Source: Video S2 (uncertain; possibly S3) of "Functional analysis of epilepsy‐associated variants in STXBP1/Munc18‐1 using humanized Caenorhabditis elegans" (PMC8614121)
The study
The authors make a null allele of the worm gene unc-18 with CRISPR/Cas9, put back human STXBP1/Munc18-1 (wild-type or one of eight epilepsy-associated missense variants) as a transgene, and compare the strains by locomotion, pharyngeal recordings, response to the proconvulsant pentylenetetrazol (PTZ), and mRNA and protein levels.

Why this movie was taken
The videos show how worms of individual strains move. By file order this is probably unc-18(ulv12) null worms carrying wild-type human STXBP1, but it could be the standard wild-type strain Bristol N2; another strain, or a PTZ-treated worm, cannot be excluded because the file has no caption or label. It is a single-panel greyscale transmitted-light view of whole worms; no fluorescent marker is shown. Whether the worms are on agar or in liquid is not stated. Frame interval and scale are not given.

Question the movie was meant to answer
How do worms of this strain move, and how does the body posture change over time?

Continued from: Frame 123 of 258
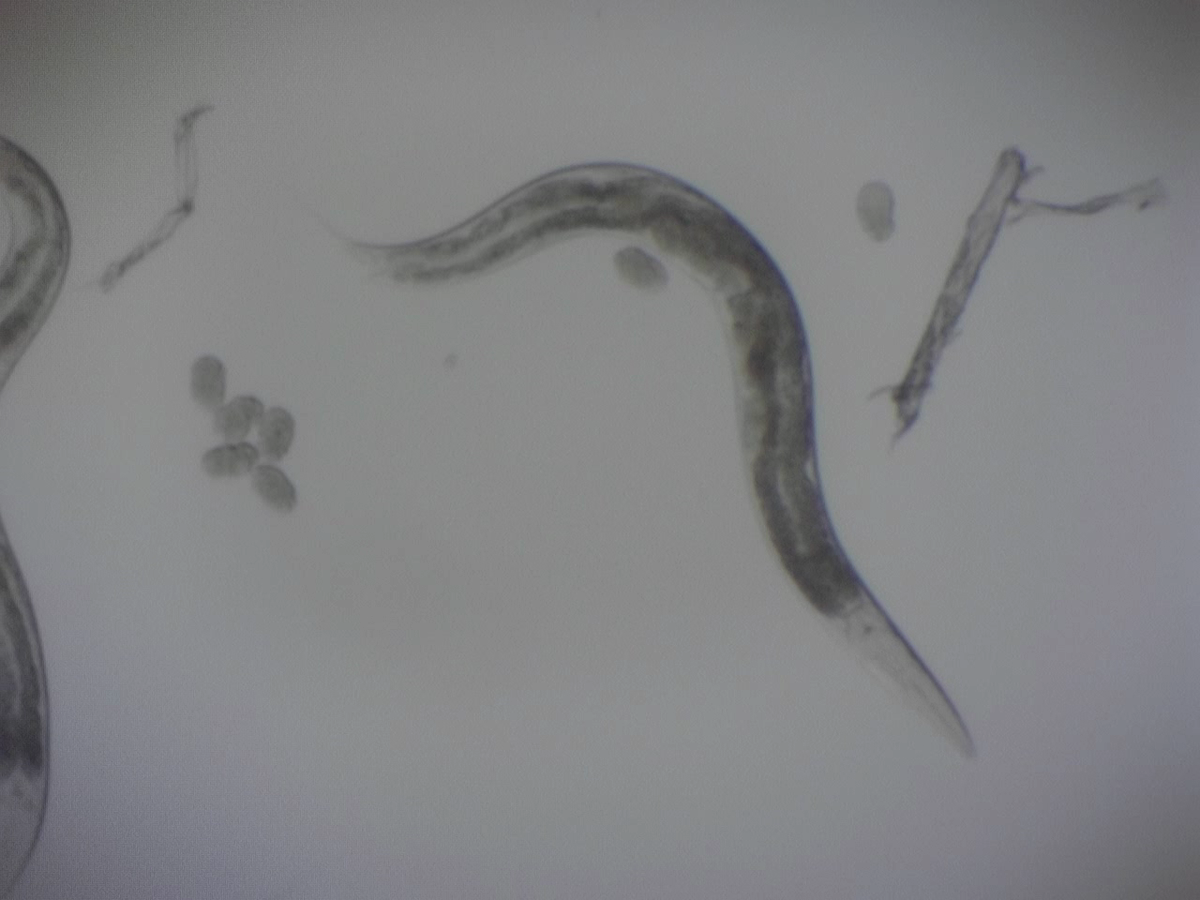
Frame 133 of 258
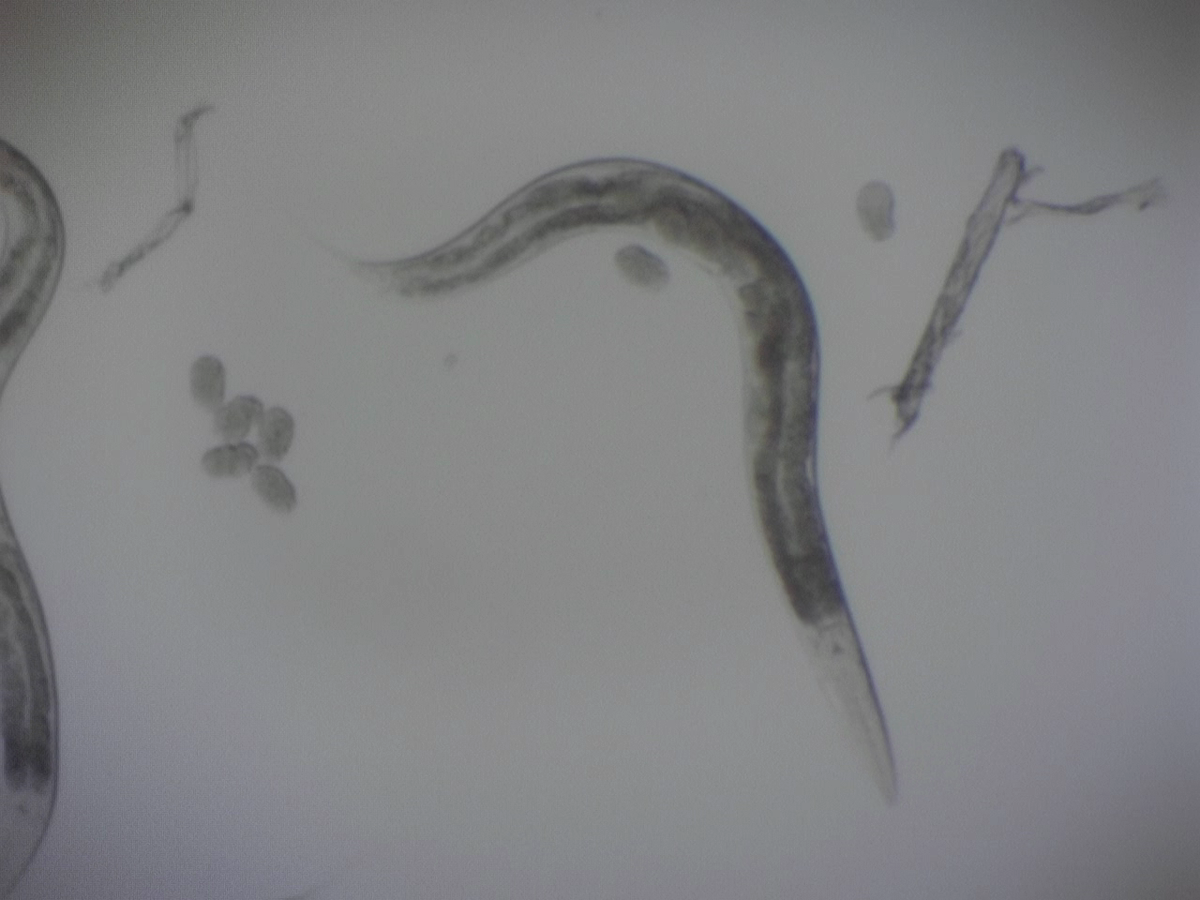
The worm now reverses its dorsal stroke while its dorsal bend moves tailward. The head moves inward slowly at first, then faster, as the neck straightens; the dorsal curve does not simply unfold but shifts back into the anterior midbody, ending about one and a half body widths behind the pharynx and weaker than before. Probably ventral head and neck muscle is shortening as GABAergic input quiets its dorsal partner, while the next dorsal segment takes up the bend. This is the clearest tailward spread so far. The accelerating head favours active drive, since a simple elastic return in a viscous medium should slow down. The head stays long and narrow throughout, so bobbing has paused during this smooth stroke.

The ventral midbody bend tightens slightly as the midbody shifts outward, pushed back ahead of the dorsal curve rather than reversed. Midbody landmarks move mostly sideways past still eggs and slip a little tailward, so the forward stretch seen with the last stroke does not continue.

The neighbour's grinder and front of the intestine advance headward as its curves shift, so it may be getting some propulsion while the central worm stays in place.

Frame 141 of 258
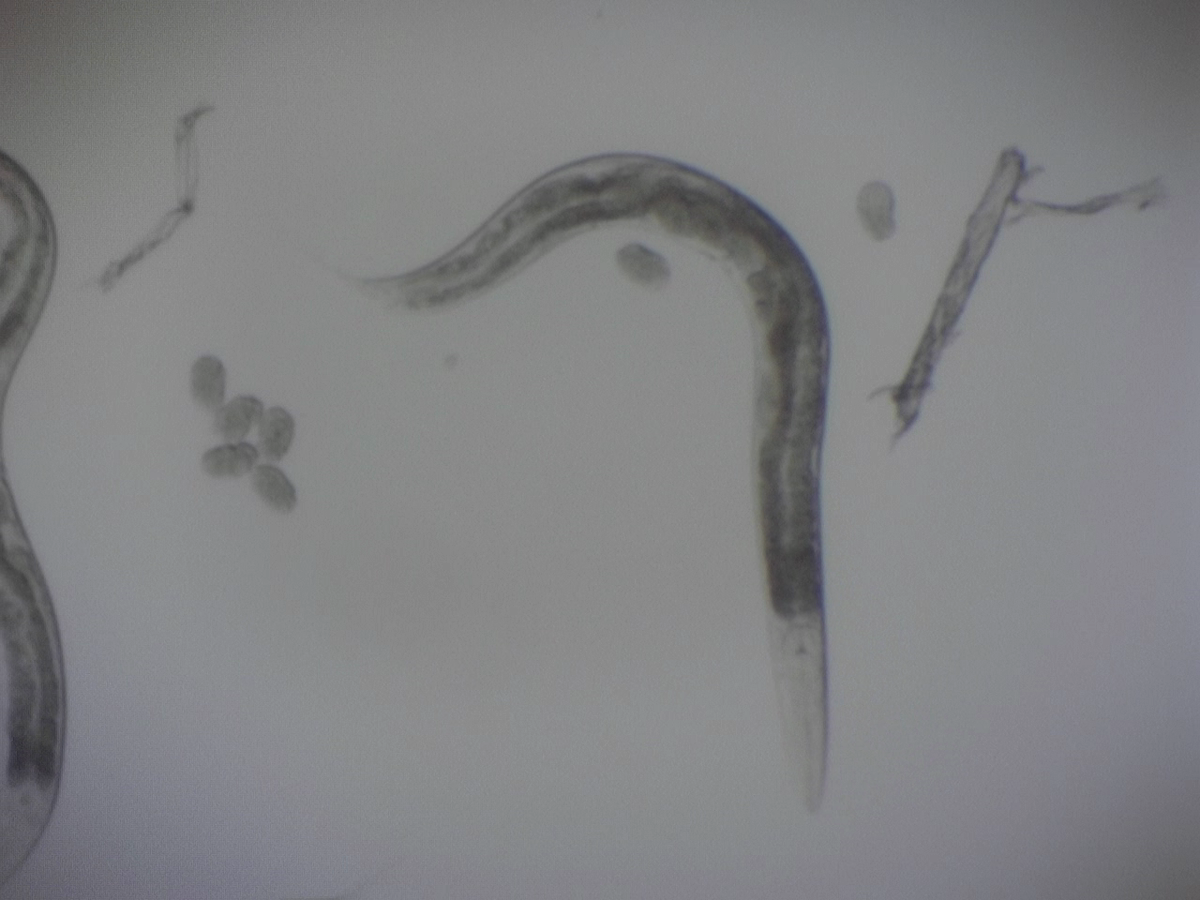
The worm completes the return swing and brings its ventral bend to a deeper C. The head moves inward fairly steadily until the neck is almost straight. Meanwhile the ventral bend at midbody tightens, with the midbody pushed outward. A passive release of the dorsal curve would not explain this tightening, so ventral muscle is probably contracting more strongly in midbody too, and perhaps in the neck, while dorsal muscle there relaxes.

The dorsal curve that had reached the anterior midbody now fades there, losing more than half its strength without moving further back, and the tail keeps its dorsal curve. The wave therefore spreads for about a tenth of the body and then dies against the standing ventral bend. Perhaps drive to the next segment is too weak to turn off the ventral side, but the frames cannot tell this from mechanical resistance. The front of the intestine moves sideways and slightly tailward, so the stroke gives no thrust. Both ends swinging in as the middle moves out again suggests slipping in low-resistance surroundings.

The neighbour's curves also shift sideways, but its grinder slips slightly backward, so the headward progress I suggested earlier was not sustained.

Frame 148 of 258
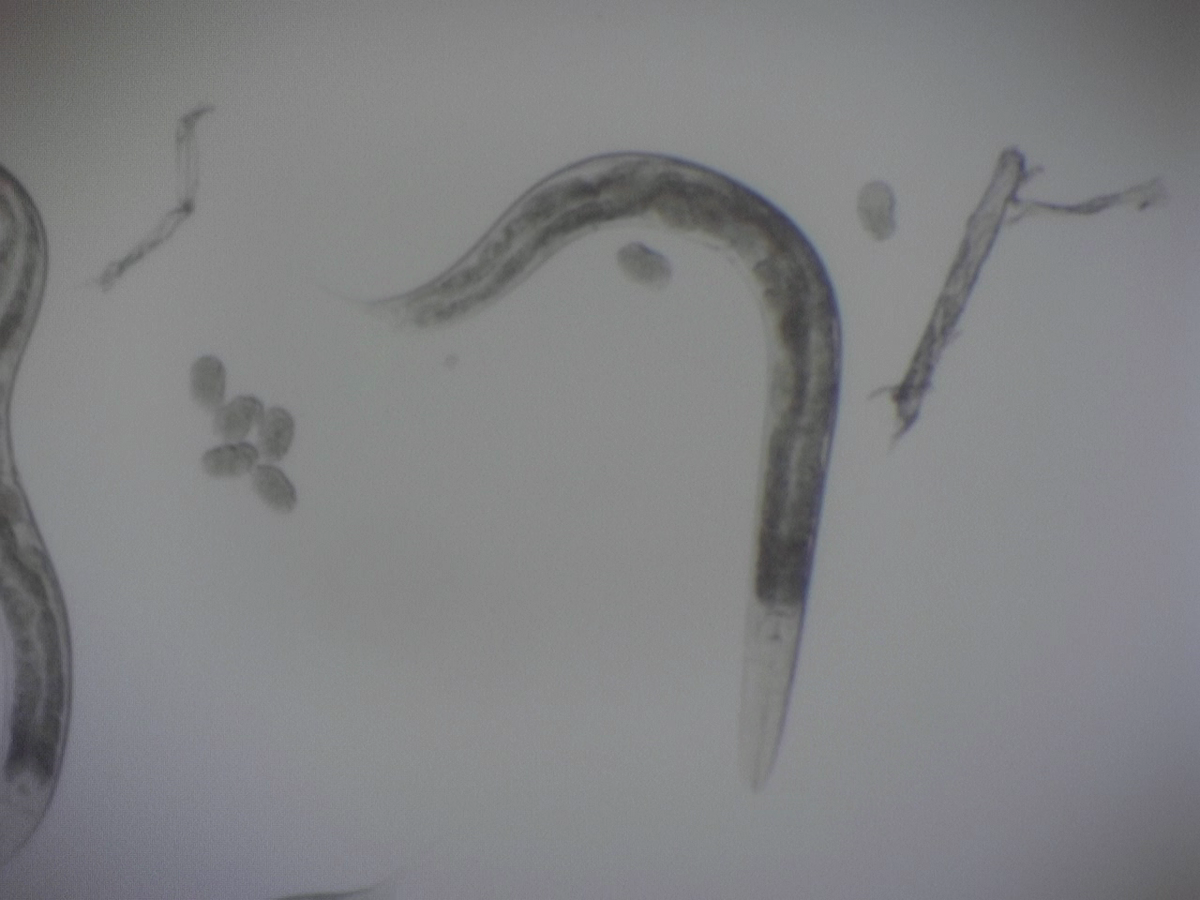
The worm carries its ventral stroke to a straight head and neck, so these now run directly into a ventral midbody C. The head swings inward fairly steadily, slowing a little at the end, while the last dorsal curvature disappears from the anterior midbody and the ventral bend spreads forward into it. The neck itself stops near straight, which passive unbending could also produce; the active part is better shown by anterior midbody turning from dorsal to slightly ventral, probably as ventral muscle contracts and GABA release relaxes its dorsal partner.

The midbody again moves outward as head and tail come in, while the tail keeps its dorsal curve. The front of the intestine and the anterior midbody slip backward past still eggs by about an eighth of a body width, but the posterior half hardly moves. The front is thus drawn toward midbody without forward travel, and the ventral bend gains ground headward rather than passing tailward as a wave.

The neighbour also shifts its curves, its two visible parts moving in opposite directions across its axis. A thin tip appears at another field edge, possibly another worm.

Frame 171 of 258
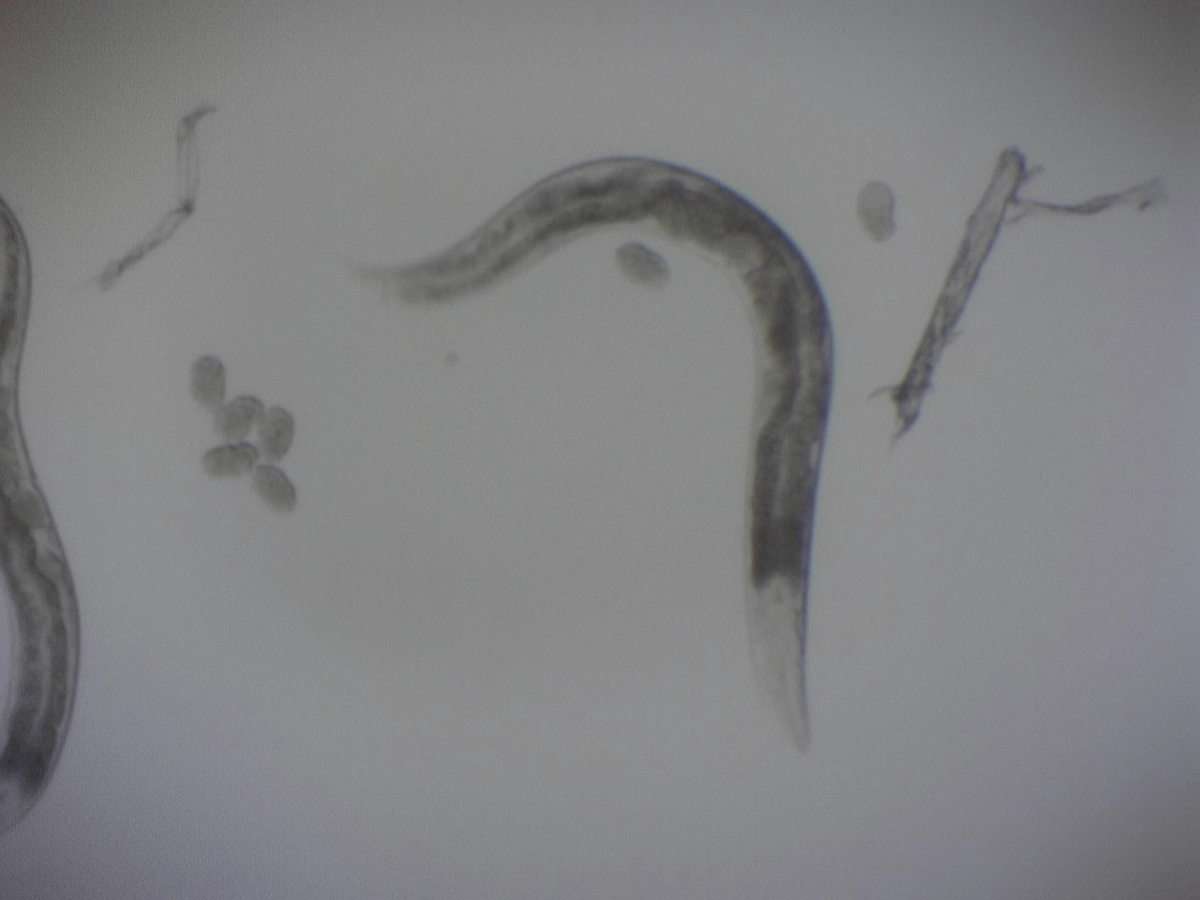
The worm first finishes its ventral stroke while bobbing its head, then reverses abruptly into a dorsal stroke. Its head and tail draw further inward as the midbody bulges outward. The head meanwhile retracts and re-extends at least three times, the last retraction being the strongest: it shortens by more than a tenth, widens, and the front of the intestine closes around the bulb holding the grinder. In a final fast step the head lengthens again, its tip passes into a dorsal curve and the tail flips outward.

Bobbing had been absent during the smooth ventral swing and returns as the stroke reaches its limit, as if head muscles on both sides now contract together instead of alternating. Because both ends reverse almost together, a wave sent back from the head is unlikely; dorsal muscle is probably recruited at both ends, perhaps with elastic recoil.

The front of the intestine ends about a quarter of a body width tailward, but midbody landmarks do not follow and even edge headward. The front half has therefore shortened rather than the worm slipping backward, and there is still no forward thrust.

The neighbour's midbody is now plainly in view, confirming a single, still-bending worm. The thin tip at the other edge withdraws, supporting another moving animal.

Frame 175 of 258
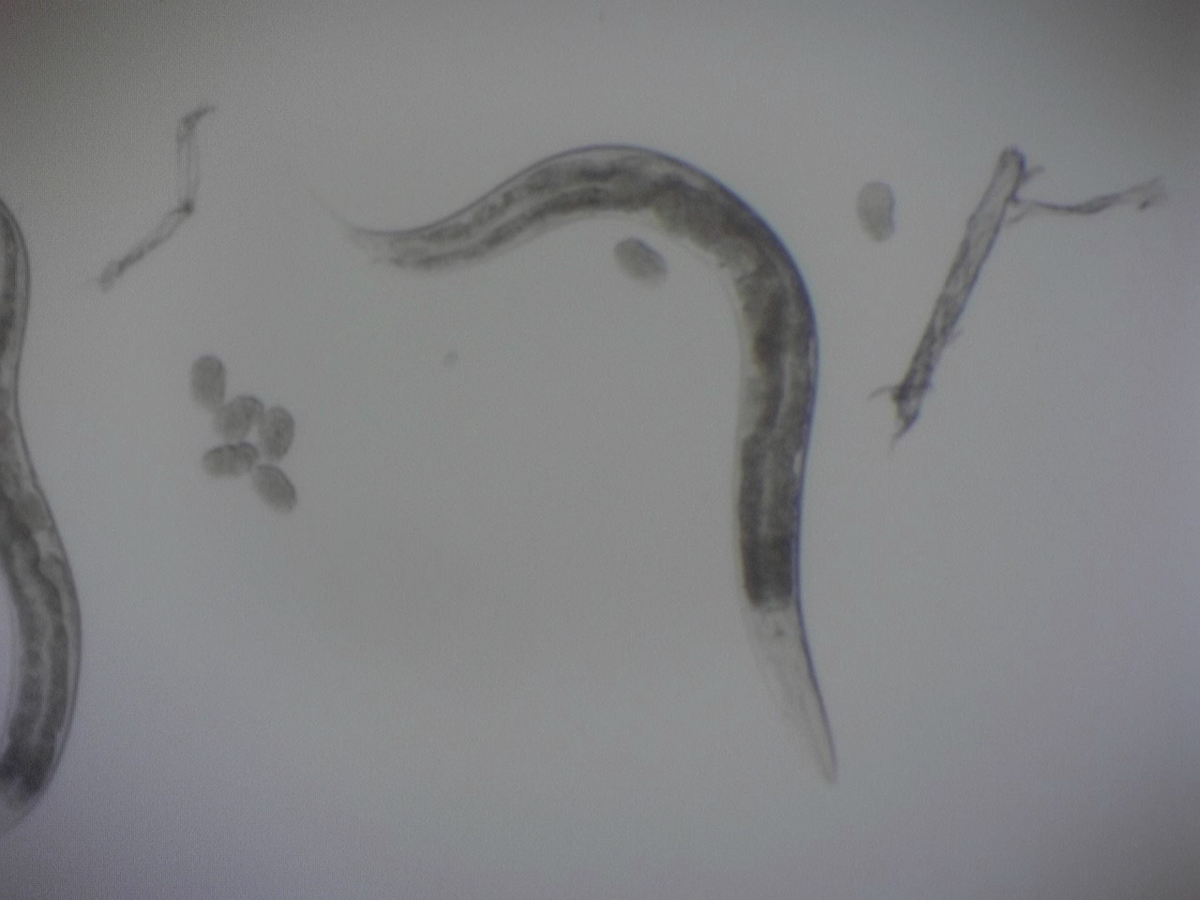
The worm continues the dorsal stroke it has just begun, opening the ventral C from both ends as its head re-extends. The head tip swings further outward and the dorsal neck curve becomes clearer, while the tail moves outward too and the midbody shifts inward. Dorsal neck and tail muscle is probably shortening as midbody ventral muscle loses tension, with elastic unbending perhaps helping. The midbody curve still does not reverse or travel.

The front of the intestine moves headward by about a fifth of a body width, roughly regaining the distance lost before, while landmarks behind midbody hardly advance. The head also grows longer and much narrower and its grinder moves off the intestine. Together these show the contracted front end letting go, rather than the whole worm exchanging ground with slippery surroundings.

The whole worm seems to advance in steps separated by a stall, and brief simultaneous stops are likely to be repeated frames, so they say nothing about motor drive. The head bobs themselves each span several different images and cannot come from such repeats. The neighbour hardly changes.

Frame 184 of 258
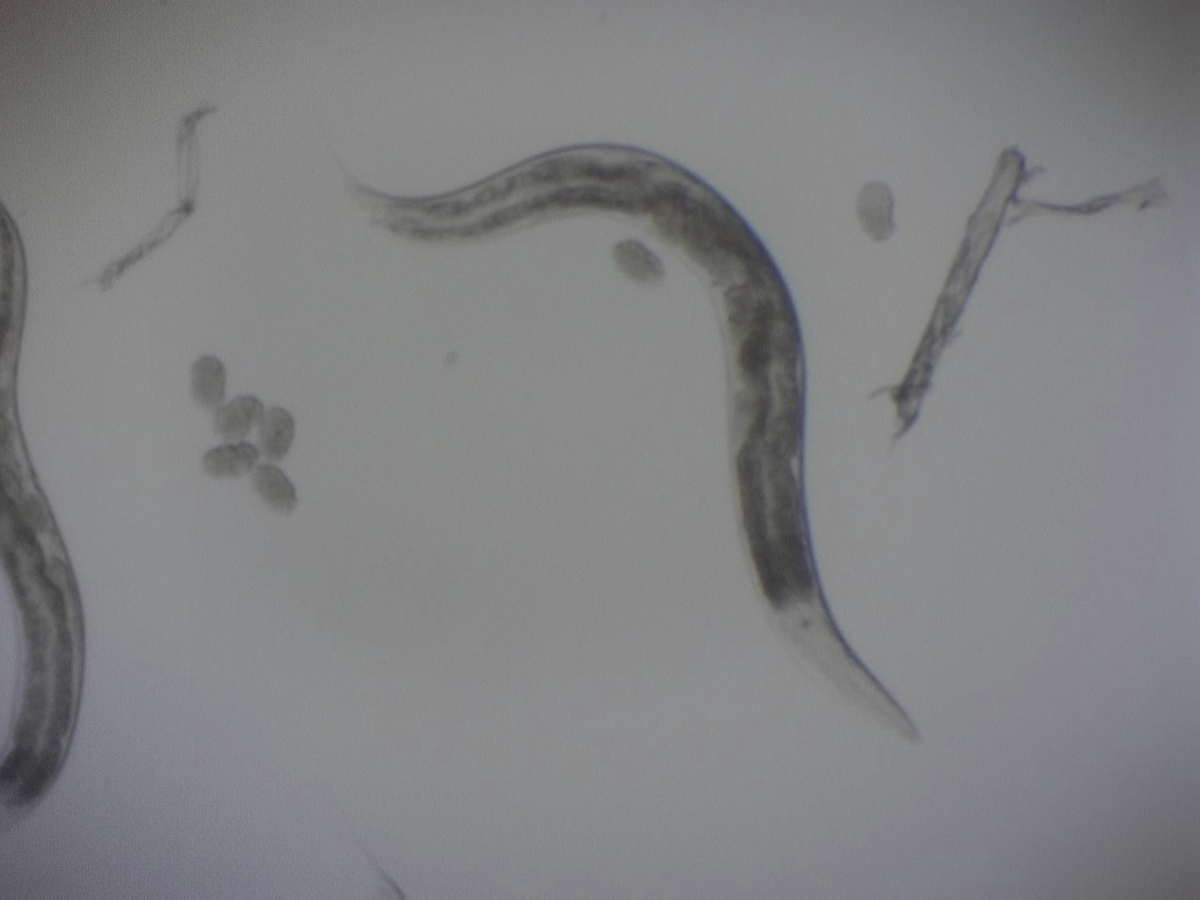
The worm bobs its head once and then drives a stronger dorsal stroke of head and neck. The head first holds, then retracts by about a tenth, dropping slightly inward and widening while the front of the intestine slips a little tailward, and then extends and swings outward fast. Repeated frames cannot produce such a reversal, so this interruption is real: head muscle on both sides probably contracts briefly before dorsal muscle alone takes over.

As the head sweeps out, a sharp dorsal bend forms where pharynx meets intestine, the tail swings further dorsally and the midbody shifts inward, its ventral arch opening. Dorsal neck muscle is probably shortening under cholinergic drive while GABA release relaxes the ventral side. Because both ends again move together, recoil against slippery surroundings may account for some of the tail's motion. The dorsal bend sharpens in the neck rather than travelling, and the front of the intestine ends up displaced mainly sideways, so net thrust is negligible.

The neighbour barely changes, while a thin tip, probably another worm's tail, enters at the field edge.

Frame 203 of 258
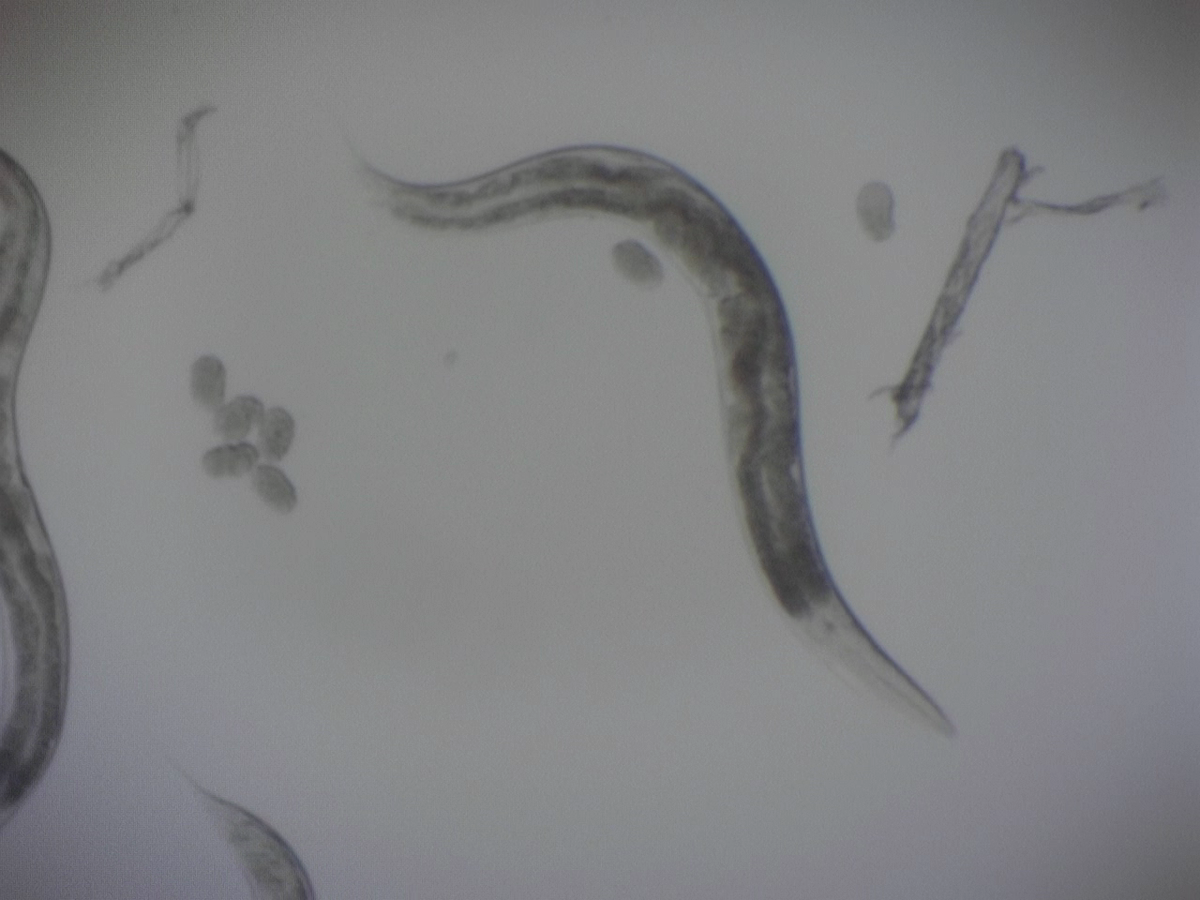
The central worm slips slightly forward while its head keeps bobbing around the dorsal bend. The head extends, retracts and drops back, swings out fast, retracts again and ends further dorsal than before. Each retraction costs about a tenth of its length and widens it, while the grinder stays visible and is pulled toward the intestine, so tilt is a poor explanation. Probably dorsal and ventral head muscle contract together in each pulse, on top of a lasting dorsal bias.

Now the front of the intestine, midbody landmarks and tail all move headward by about an eighth of a body width past still eggs, while the ventral arch stays nearly fixed. Ends moving the same way cannot come from unbending or from head shortening alone, so a little thrust, probably from the neck and tail bends, may be reaching the body; no clear wave travels.

The neighbour's bends shift, and its internal landmarks slip tailward. The thin tip at the other edge proves to be a worm's tail: it enters tail-first, hooks, then partly straightens. That fits backing up or a strong posterior swing, probably by a third worm, and shows vigorous posterior movement nearby.

